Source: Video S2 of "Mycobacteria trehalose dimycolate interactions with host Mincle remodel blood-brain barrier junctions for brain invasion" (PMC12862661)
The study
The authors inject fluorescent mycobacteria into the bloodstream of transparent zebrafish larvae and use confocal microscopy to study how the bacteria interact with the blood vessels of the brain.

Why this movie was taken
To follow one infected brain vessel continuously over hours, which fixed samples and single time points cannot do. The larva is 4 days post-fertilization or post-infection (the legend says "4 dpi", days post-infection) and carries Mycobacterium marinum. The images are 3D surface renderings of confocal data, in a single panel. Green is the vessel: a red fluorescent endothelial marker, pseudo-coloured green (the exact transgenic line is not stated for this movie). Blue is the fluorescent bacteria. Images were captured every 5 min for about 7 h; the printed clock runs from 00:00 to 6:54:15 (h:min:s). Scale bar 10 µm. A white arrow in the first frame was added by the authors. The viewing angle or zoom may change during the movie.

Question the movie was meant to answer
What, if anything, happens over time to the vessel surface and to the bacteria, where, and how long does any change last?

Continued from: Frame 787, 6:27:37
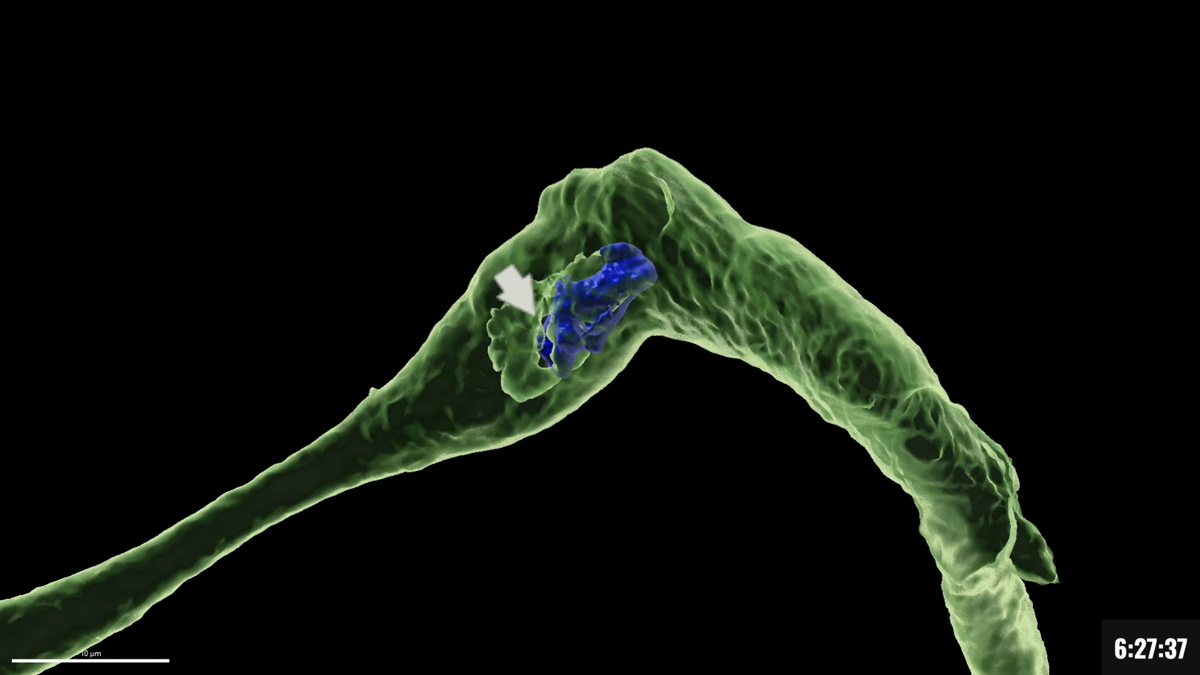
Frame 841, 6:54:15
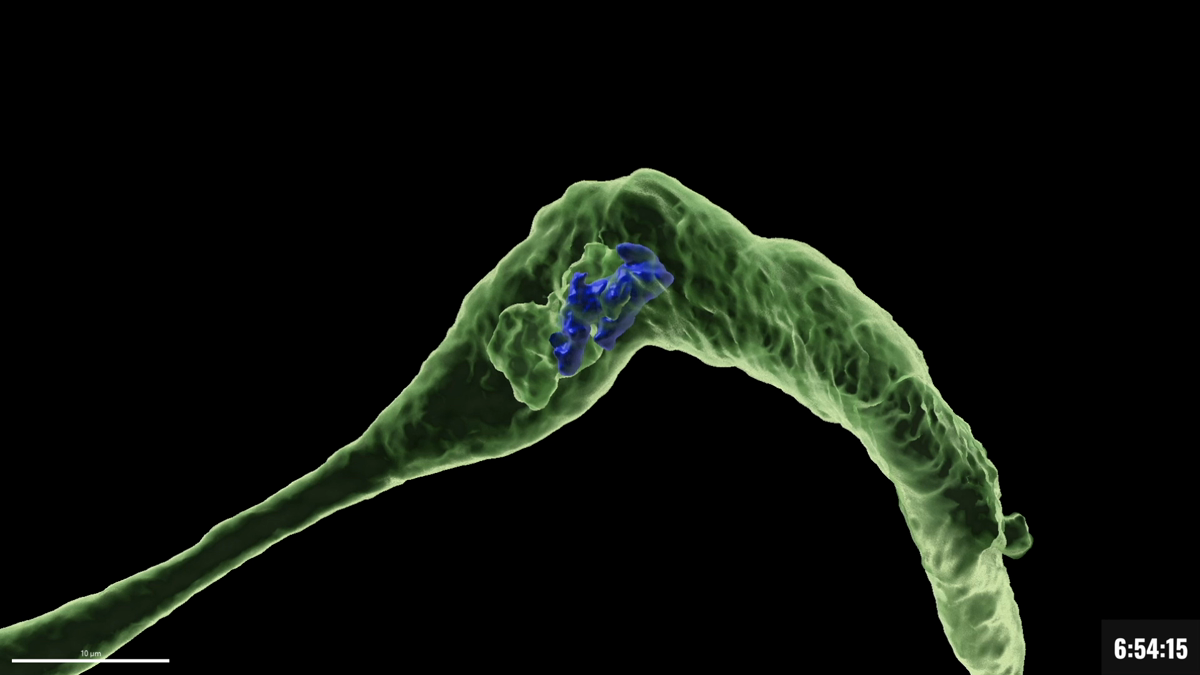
The endothelium beside the bacteria flickers through its last small openings, and the movie ends without a clear gap at this resolution. The marginal slit closes by about 6:31, a hole under 1 µm and small loops return in the adjoining marker patch around 6:36, and only pinpoints remain at 6:40-6:46. At 6:49 a ragged slit about 2 µm long again exposes bacteria along their margin, although the authors' arrow is gone; at 6:54 the patch is a lobed sheet about 5 by 7 µm without a clear hole. One closed time point cannot show lasting sealing. Over seven hours, openings recur here for minutes to tens of minutes, fitting small pores that reseal, though thin, dim membrane is not excluded.

The bacteria remain at the bend, about 10 µm long, now split into two prongs toward the straight arm. They have regrouped without clear growth or visible exit.

The straight arm ends near 3 µm wide, less than a third of its starting width, and its taper reaches closer to the bulge. In developing zebrafish brain, vessels that lose flow thin and then collapse in this way (PMC3419171), so blocked flow is a plausible cause. The far-end spike is lost by 6:40 and a 2 µm knob appears at 6:54, so no stable branch formed.

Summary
Brain capillary endothelium forms a thin, sealed tube that normally keeps blood-borne microbes out of the tissue. Here *M. marinum* lodges at a vessel bend, and the endothelial surface beside it opens and closes repeatedly. A broad rim around the cluster at 00:00 is reduced to fragments by 9:43. Gaps then recur at about 1:09-1:20, 1:34-2:00, 2:13-2:23, 2:33-2:53, 3:02-3:12, 3:22-4:12, 4:28-4:46, 5:01-5:21, 5:41-5:50, 6:05-6:16 and 6:26, with small flickers until 6:49 and none clear at 6:54. Actin-driven membrane remodelling probably acts fast enough to explain this. The cluster slides 5-6 µm from the bend into the straight arm between 2:00 and 2:43, then jumps back about 6 µm by 4:12. It compacts from about 12 to 6 µm by 0:49 and ends near 10 µm. Its visible area fluctuates without a trend (about 16 µm² at the start, 17 µm² at the end), so it regroups rather than clearly grows. Meanwhile the straight arm narrows steadily, from about 10 to 3 µm, while the bacterial segment stays near 11 µm.

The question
The movie answers partly. Opening-like gaps about 1-4 µm across recur in roughly ten rounds at the margin of the bacterial cluster, mostly on the side facing the straight arm. Most rounds last about 10-25 minutes; the longest, changing shape, lasts about 45 (3:22-4:06). The authors' two arrow styles follow the same rhythm, apparently one for opening and one for shrinking, with no arrow for most closed periods. The frames at 2:17:59 and 3:46:47 show gaps best; 2:08 and 5:35:19 show closure. This fits small pores that reseal. The bacteria-free patches are something else: they look twice as bright as bare wall and grow and shrink with vessel width, so they are probably the luminal surface. Yet small holes also appear away from bacteria (1:14, 4:32), and some gaps at the cluster could be folds of that inner surface. No bacteria are seen clearly outside the vessel, although a tail touches its edge at about 5 min. True perforation and exit are therefore unproven.

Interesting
1. The straight arm thins from the first hours, to about 8 µm by 2:05, 6.7 by 4:16, 5.3 by 5:35 and 3 at the end. Its luminal patches shrink with it and large ones are gone after about 3 h. Marker fading should make cavities look larger, so lumen collapse is more likely. *M. marinum* microcolonies can block brain vessels (PMC12431238), and obstructed brain vessels in zebrafish thin and are pruned (PMC3419171). I am confident of the narrowing but not of its cause. A plasma tracer, labelled red cells and a pericyte reporter would separate lost flow from contraction; uninfected vessels would control for long imaging.

2. The cluster moves as a unit: a 45-minute slide out, a jump back within 5 minutes, and a partial return. Because the species is non-motile, a phagocyte, flow or endothelium probably carries it. I am confident it moves but unsure of the carrier. In other infected larvae, early microcolonies can detach from brain vessels within minutes to hours (PMC12431238). Macrophage and neutrophil reporters, or macrophage depletion, would test this.

3. Openings recur around one moving cluster, yet some do not touch bacteria (4:12, 5:41), and one persisted briefly after the bacteria left. This could mean a locally weakened or secretion-exposed wall, or endothelium trying to engulf the cluster, as brain endothelium does with trapped microspheres, through cups (PMC7671188). My confidence is low to moderate. Membrane and actin reporters, tracer leakage, and ESX-1-deficient bacteria would test it.

